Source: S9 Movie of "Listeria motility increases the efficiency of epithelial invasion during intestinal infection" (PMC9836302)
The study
The authors use two-photon imaging of explanted mouse and human intestine, together with computer simulations, to ask whether and how bacterial motility affects the way Listeria meets the gut lining.

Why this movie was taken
Culture temperature changes more than flagella in Listeria, so two strains both grown at room temperature (RT) are compared. Pieces of human ileum were challenged with 10403 (top, parental strain) or a 10403 flaA deletion mutant (bottom, labelled flaA mut; flaA is the flagellin gene). Green: bacteria (BacLight-Green dye, according to the methods). Red: 10 kD rhodamine-dextran, marking the lumen. Dark oval areas on the red are villi. Faint blue is not explained in the caption; elsewhere in the paper blue is epithelial autofluorescence. Left: full fields; right: enlargements of the boxed regions. Printed clock 0 to 12.065 s, 120 frames, about 0.1 s apart. Scale bar 50 µm (left panels).

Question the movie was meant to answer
How do bacteria of each strain behave in the lumen and at the epithelial surface, and do the two strains differ?

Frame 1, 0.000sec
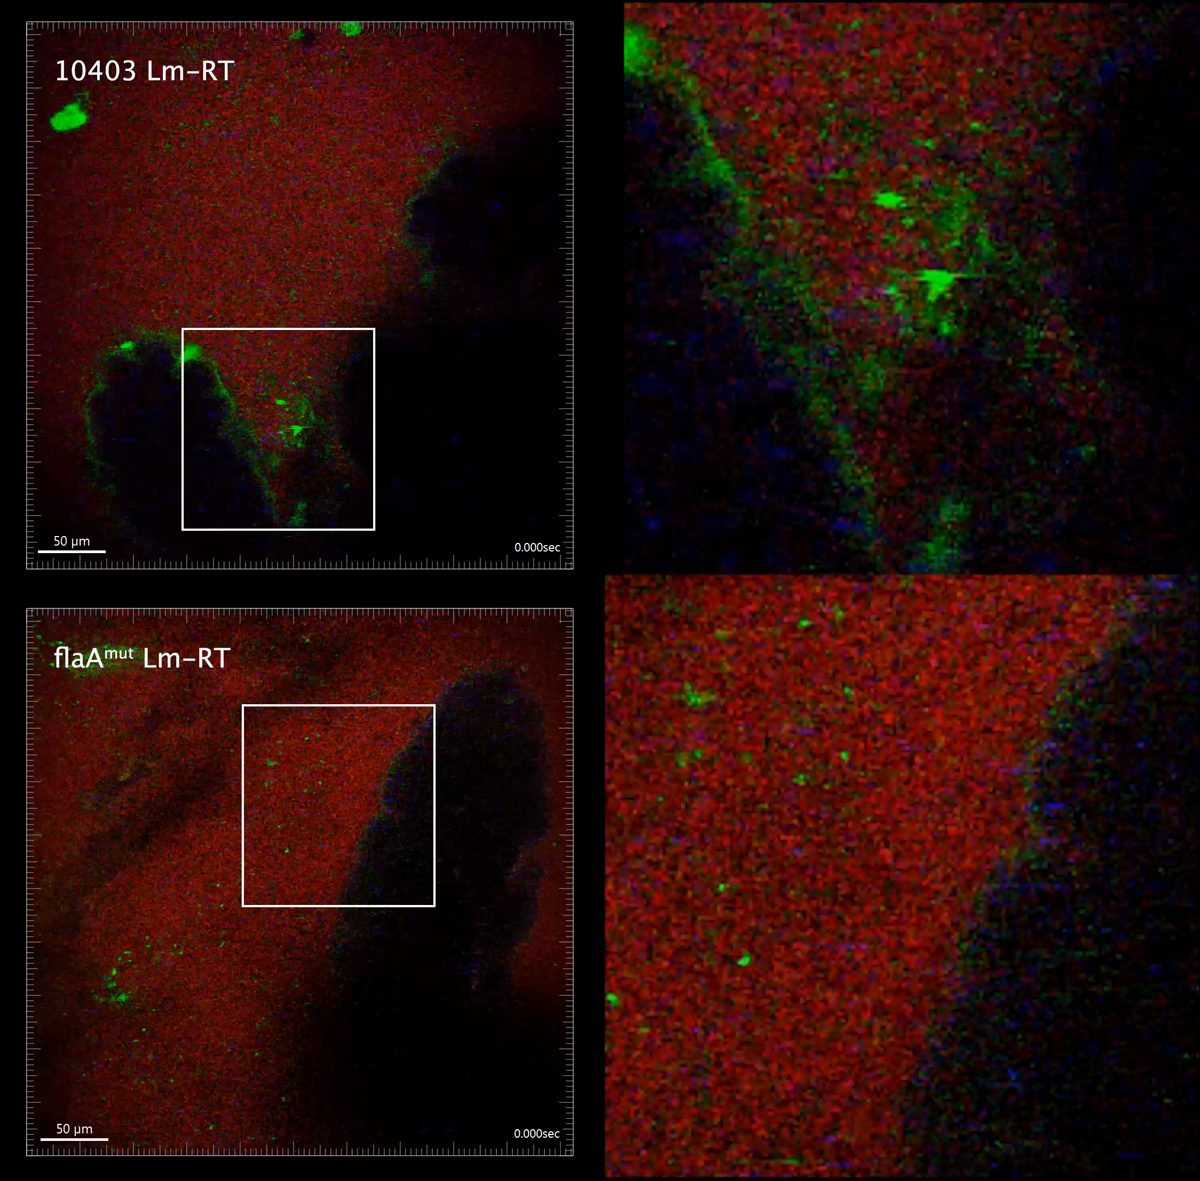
Human ileal villi project into a lumen filled with 10 kD dextran. Their epithelium, sealed by tight junctions, excludes the tracer, so the villi stand out as dark ovals with sharp borders. To invade, Listeria must first reach this surface. It is known from other work that Listeria makes flagella at room temperature and represses them at 37 °C (PMC3150276). Both strains here were grown cool, so the comparison isolates flagellin: 10403 should be able to swim, while the flaA mutant, lacking a filament, should only diffuse or be carried by fluid.

At time zero, the parental sample has BacLight signal along the villus surface, a dense group of bright bodies in the cleft between neighbouring villi, probably aggregates, and many dim points scattered through the open lumen, the likely single bacteria. The rim is a continuous line rather than resolved cells, and the mutant villus has a weaker one, so it could be partly free dye or autofluorescence. The flaA mutants also lie in open lumen, fewer but brighter, with the brightest in the enlargement roughly 35 µm or more from the villus.

So the parental cleft holds more signal near epithelium, but one frame cannot show swimming, and bacterial density, clumping or villus geometry could explain the difference. The next seconds should separate directed runs from jiggling or shared drift.

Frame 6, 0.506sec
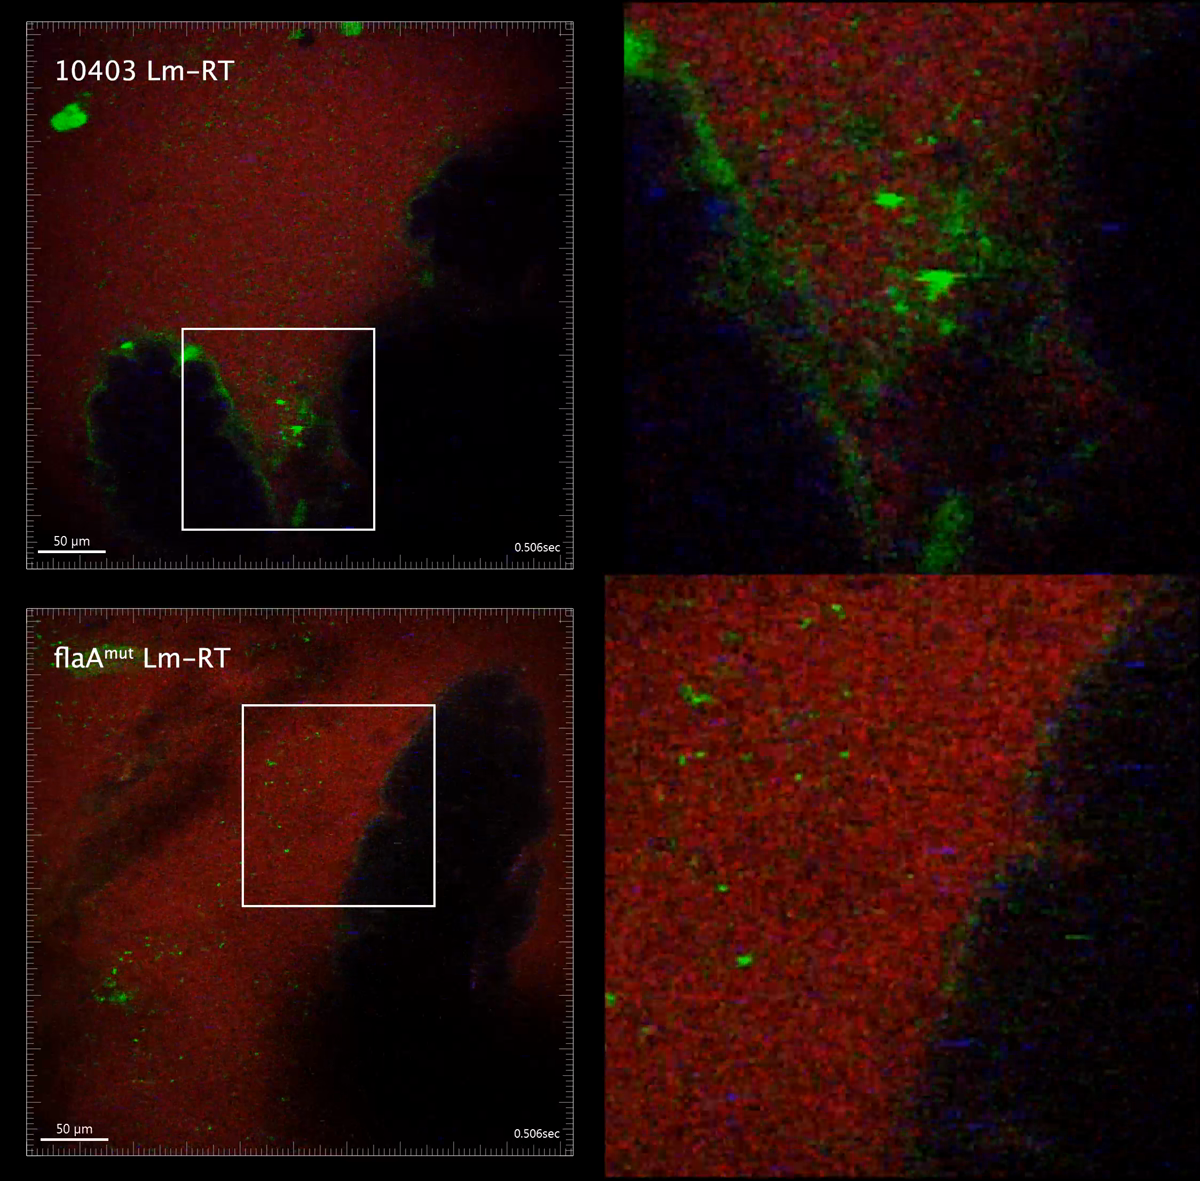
Over this half second the flaA mutants behave as non-swimmers: their dots in open lumen, including a small cluster, keep the same positions relative to each other and to the villus, within about 1 µm. Listeria grown cool swims at a median of about 20 µm/s near a surface in other work (PMC10470941); even a slow swimmer at 10 µm/s would have gone about 5 µm. Free diffusion of a bacterium this size would give only about 1 µm, so these cells could be diffusing or held in mucus. Their fixed arrangement also argues against appreciable fluid flow carrying them to the epithelium.

The parental sample holds two populations. The brightest bodies in the cleft stay put, so these are probably aggregates or trapped cells. The dim bacteria in open lumen rearrange much more than the mutants: their pattern correlates only about 0.3 with itself after half a second, against about 0.7 for the mutants. Swimmers crossing the thin optical plane would do this, although no single run is clear yet and dimmer spots suffer more from noise. The BacLight rim on the villus persists without net gain.

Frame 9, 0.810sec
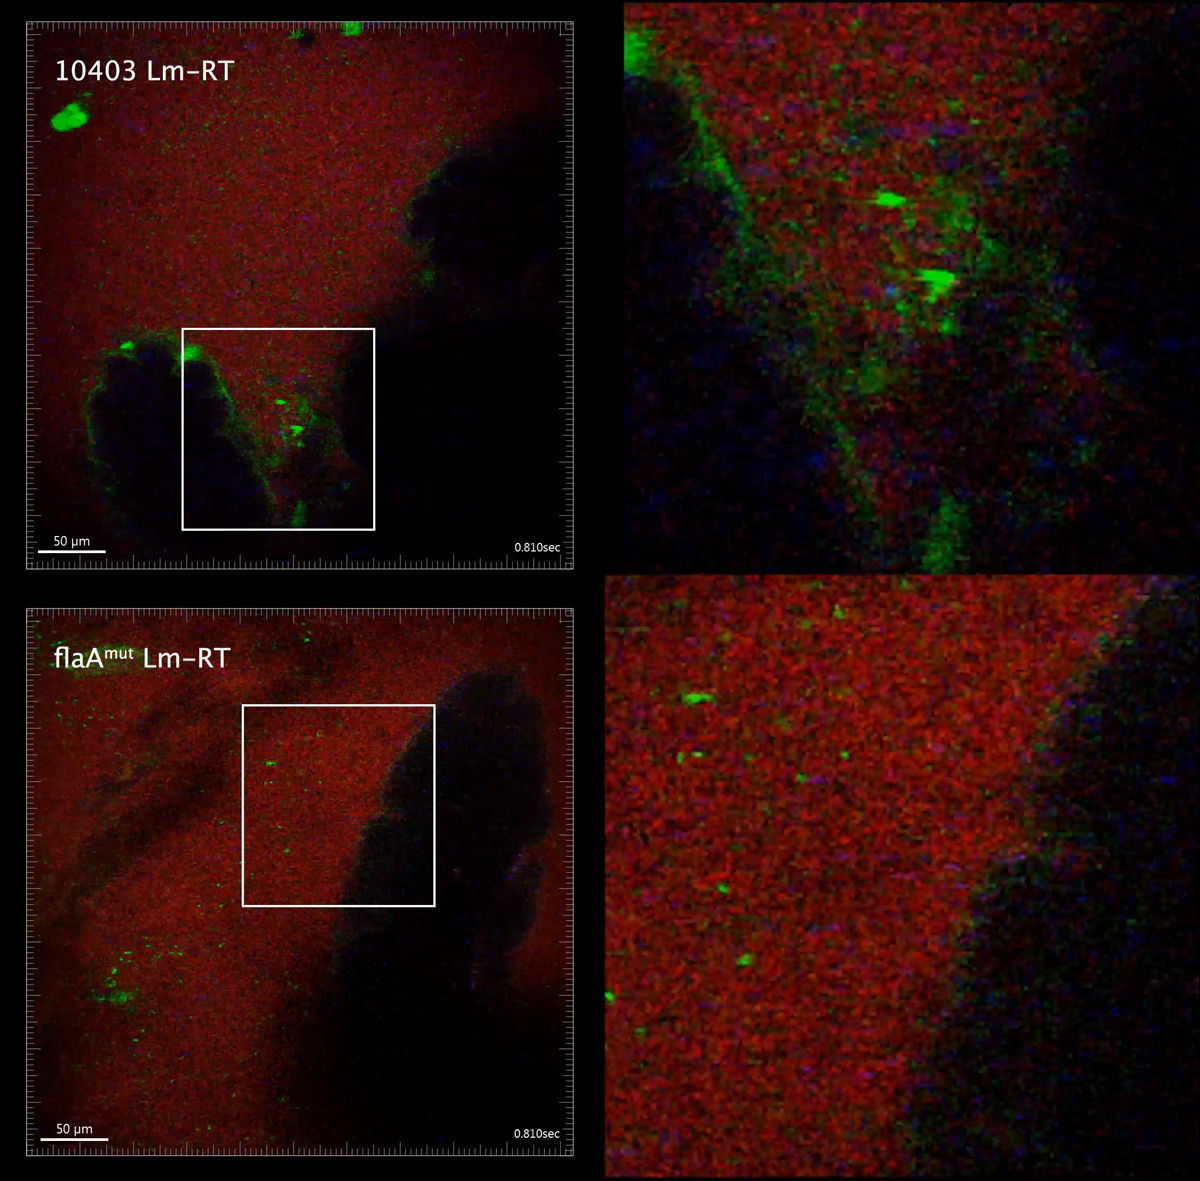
The flaA mutants do not visibly redistribute over these 0.3 s. They remain passive: the separate cells in open lumen stay within about 1 µm of where they were, whereas a 10 µm/s swimmer would have covered about 3 µm. Their small cluster changes outline and one cell near it dims, which could be Brownian turning or slipping out of the optical plane, though detector noise could do as much. With no approach to the villus, these cells still show no means of closing a gap of tens of micrometres.

In the parental sample, the two brightest bodies in the cleft also hold position, supporting aggregates or trapped cells. The dim bacteria in open lumen again rearrange faster than the mutants, but 0.3 s is too short to tell a directed run from a cell bobbing through the plane. The BacLight rim on the villus flickers without steady gain, so any bacteria there probably arrived before imaging began.

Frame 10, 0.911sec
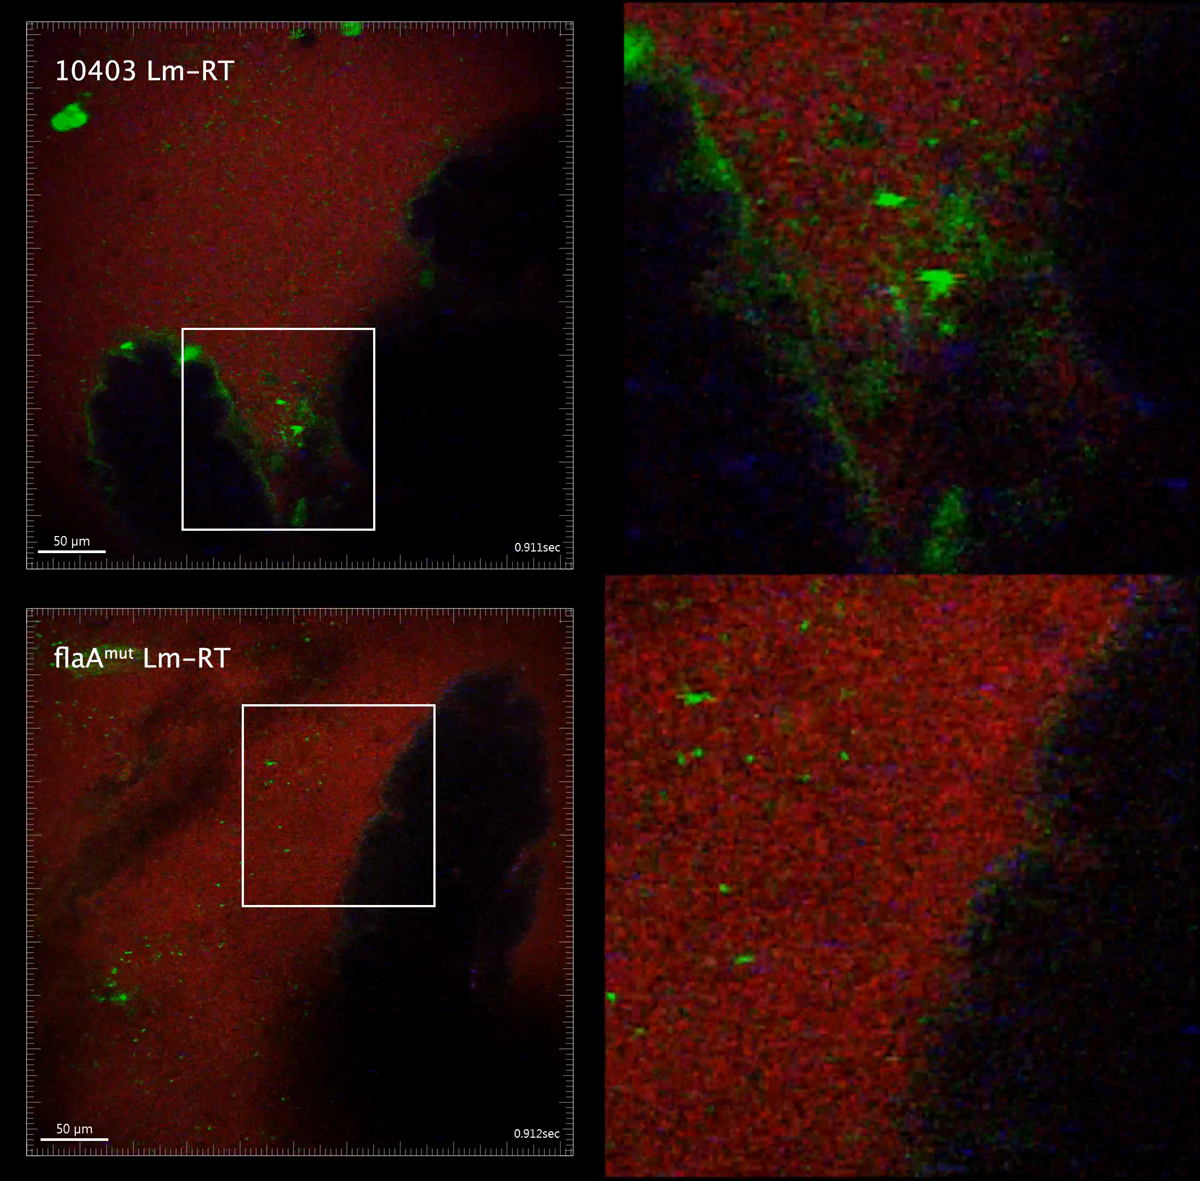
Neither strain visibly redistributes in this tenth of a second, and a 10 µm/s swimmer would cover only about 1 µm, so the interval cannot by itself separate swimming from diffusion. It does clarify the flaA mutants: the dimmed cell beside their small cluster is bright again in its old place, and two cells farther up the lumen trade brightness without shifting. The earlier dimming was therefore not a departure. These cells probably turn or bob slightly through the optical plane, although noise could contribute, and none approaches the villus.

In the parental sample, the two bright bodies in the cleft remain fixed. Weaker BacLight signal around them and along the upper villus flank looks more continuous, but this frame is smoother overall, so that is not evidence of new arrivals. The haze overlaps dextran-poor patches, perhaps mucus or shed material that holds bacteria. One dim bacterium in the lumen above the cleft shifts about 2 µm away from it, more than diffusion would usually give in this time, but one step is not a run.

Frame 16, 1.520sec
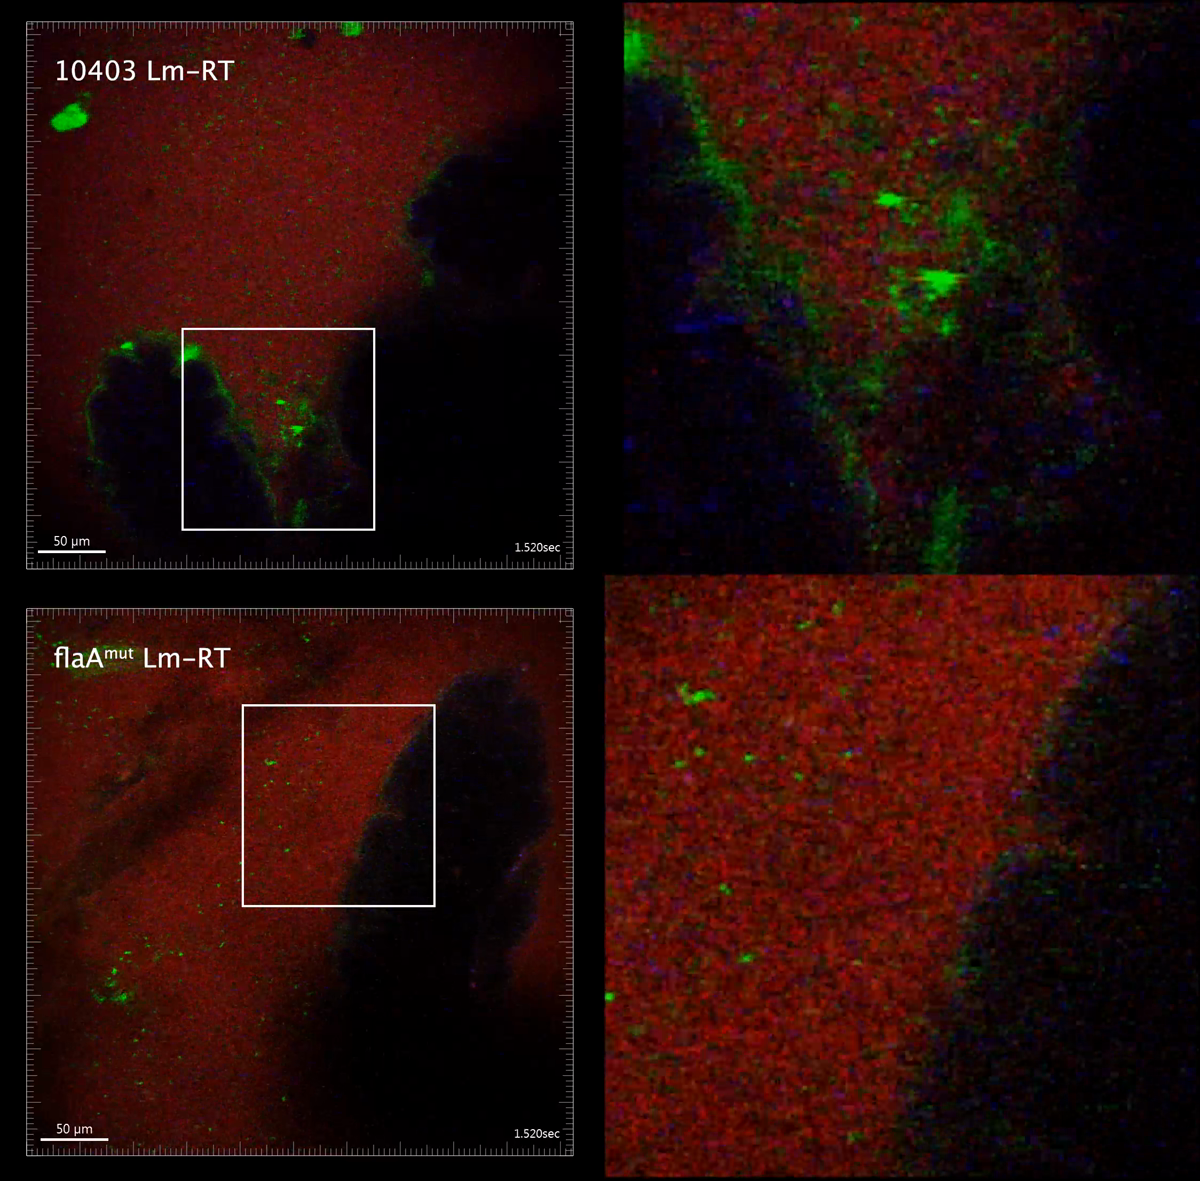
The flaA mutants still show only local, passive movement, and 0.6 s is a fairer test than the last interval: a 10 µm/s swimmer would cover about 6 µm, whereas free diffusion predicts roughly 1 µm. The separate cells keep their arrangement and shift by no more than about 1 µm, with no net approach to the villus. The small cluster does change, its compact bar opening into a bent, branched outline without its centre travelling. Its joined cells are probably being turned and flexed by thermal motion, though noise affects the fine shape.

The parental sample now gives a first short run. The dim bacterium in the lumen above the cleft keeps moving away from the cleft until about 1.2 s, about 6 µm in 0.5 s since it appeared, then slows. That is 12 µm/s, while its neighbours do not share the motion, so flow is unlikely and flagellar swimming is the simplest cause. The two cleft bodies remain fixed, as does much of the weaker BacLight signal around them and deeper between the villi, which favours bacteria or dyed material held in mucus. The villus rim shows no clear gain.

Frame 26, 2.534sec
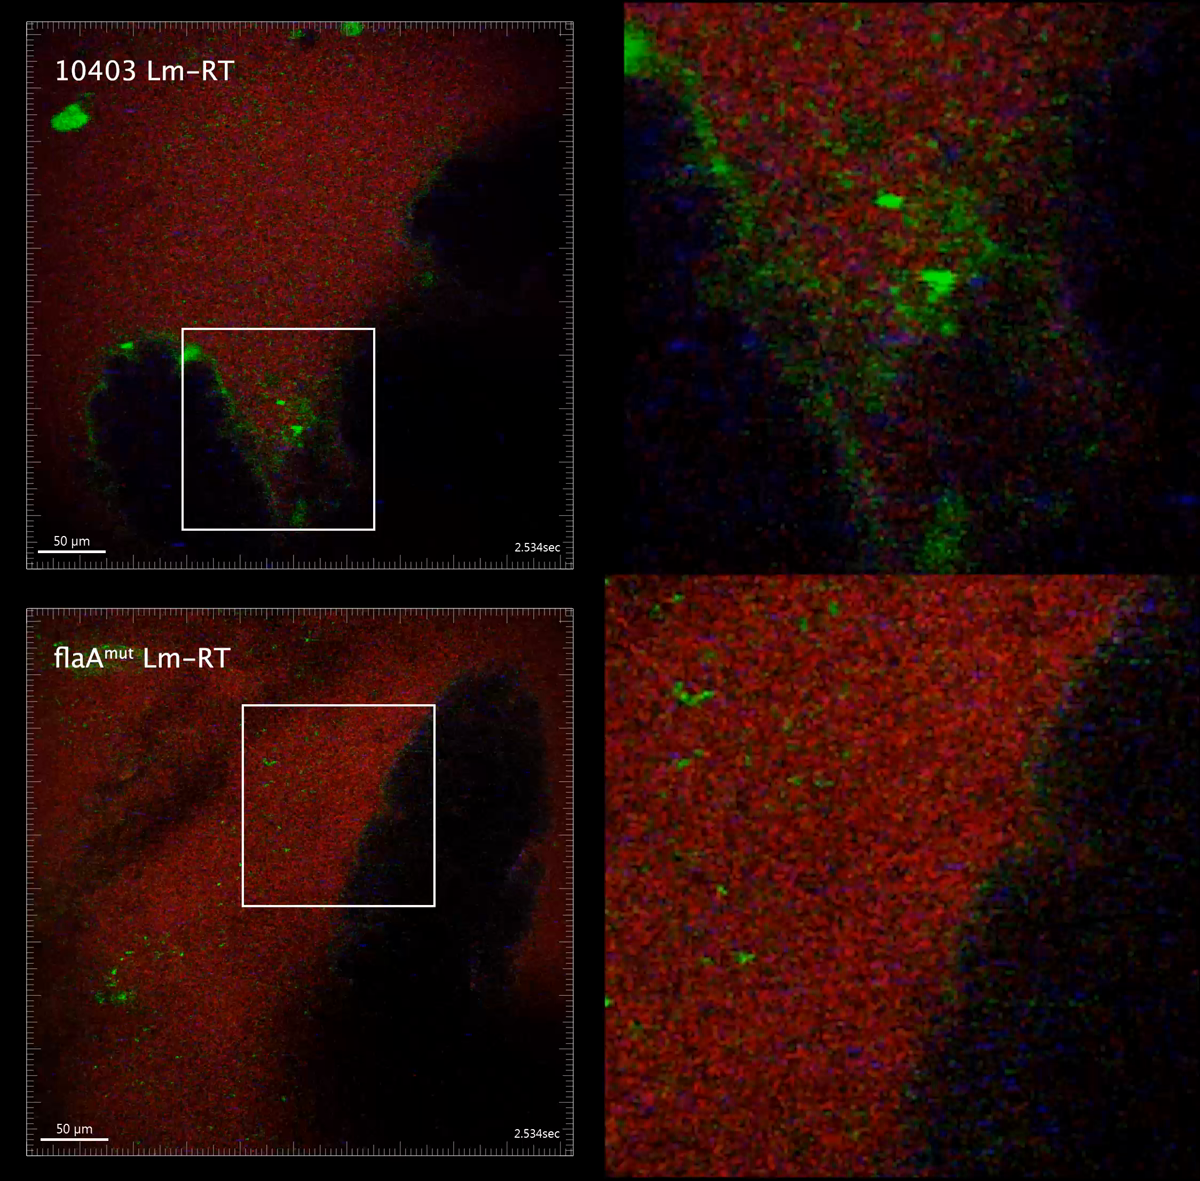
The flaA mutants still show no means of crossing the lumen, and this full second is the strongest test so far: a 10 µm/s swimmer would cover about 10 µm, yet the cells that can be followed stay within roughly 1 µm, as expected for diffusion or loose trapping. One cell below the small cluster fades where it lay, and a faint spot appears several µm away beside another cell. No continuous path links them, so focal-plane crossing or noise explains this better than travel. The cluster keeps its bent outline and lengthens slightly, from about 10 to 11 µm, as a short chain flexing or tilting slowly in still fluid would.

Parental bacteria do travel. One just above the cleft, in lumen open to dextran, covers about 6 µm in 0.7 s along a continuous path leading out of the cleft, and the dim cells in open lumen have largely changed places by the end of the second, far more than the mutants. Both bright cleft bodies and the patch deeper between the villi hold position, as lodged aggregates would. The villus rim persists without clear gain, so the swimming seen here has not yet added bacteria to the surface.

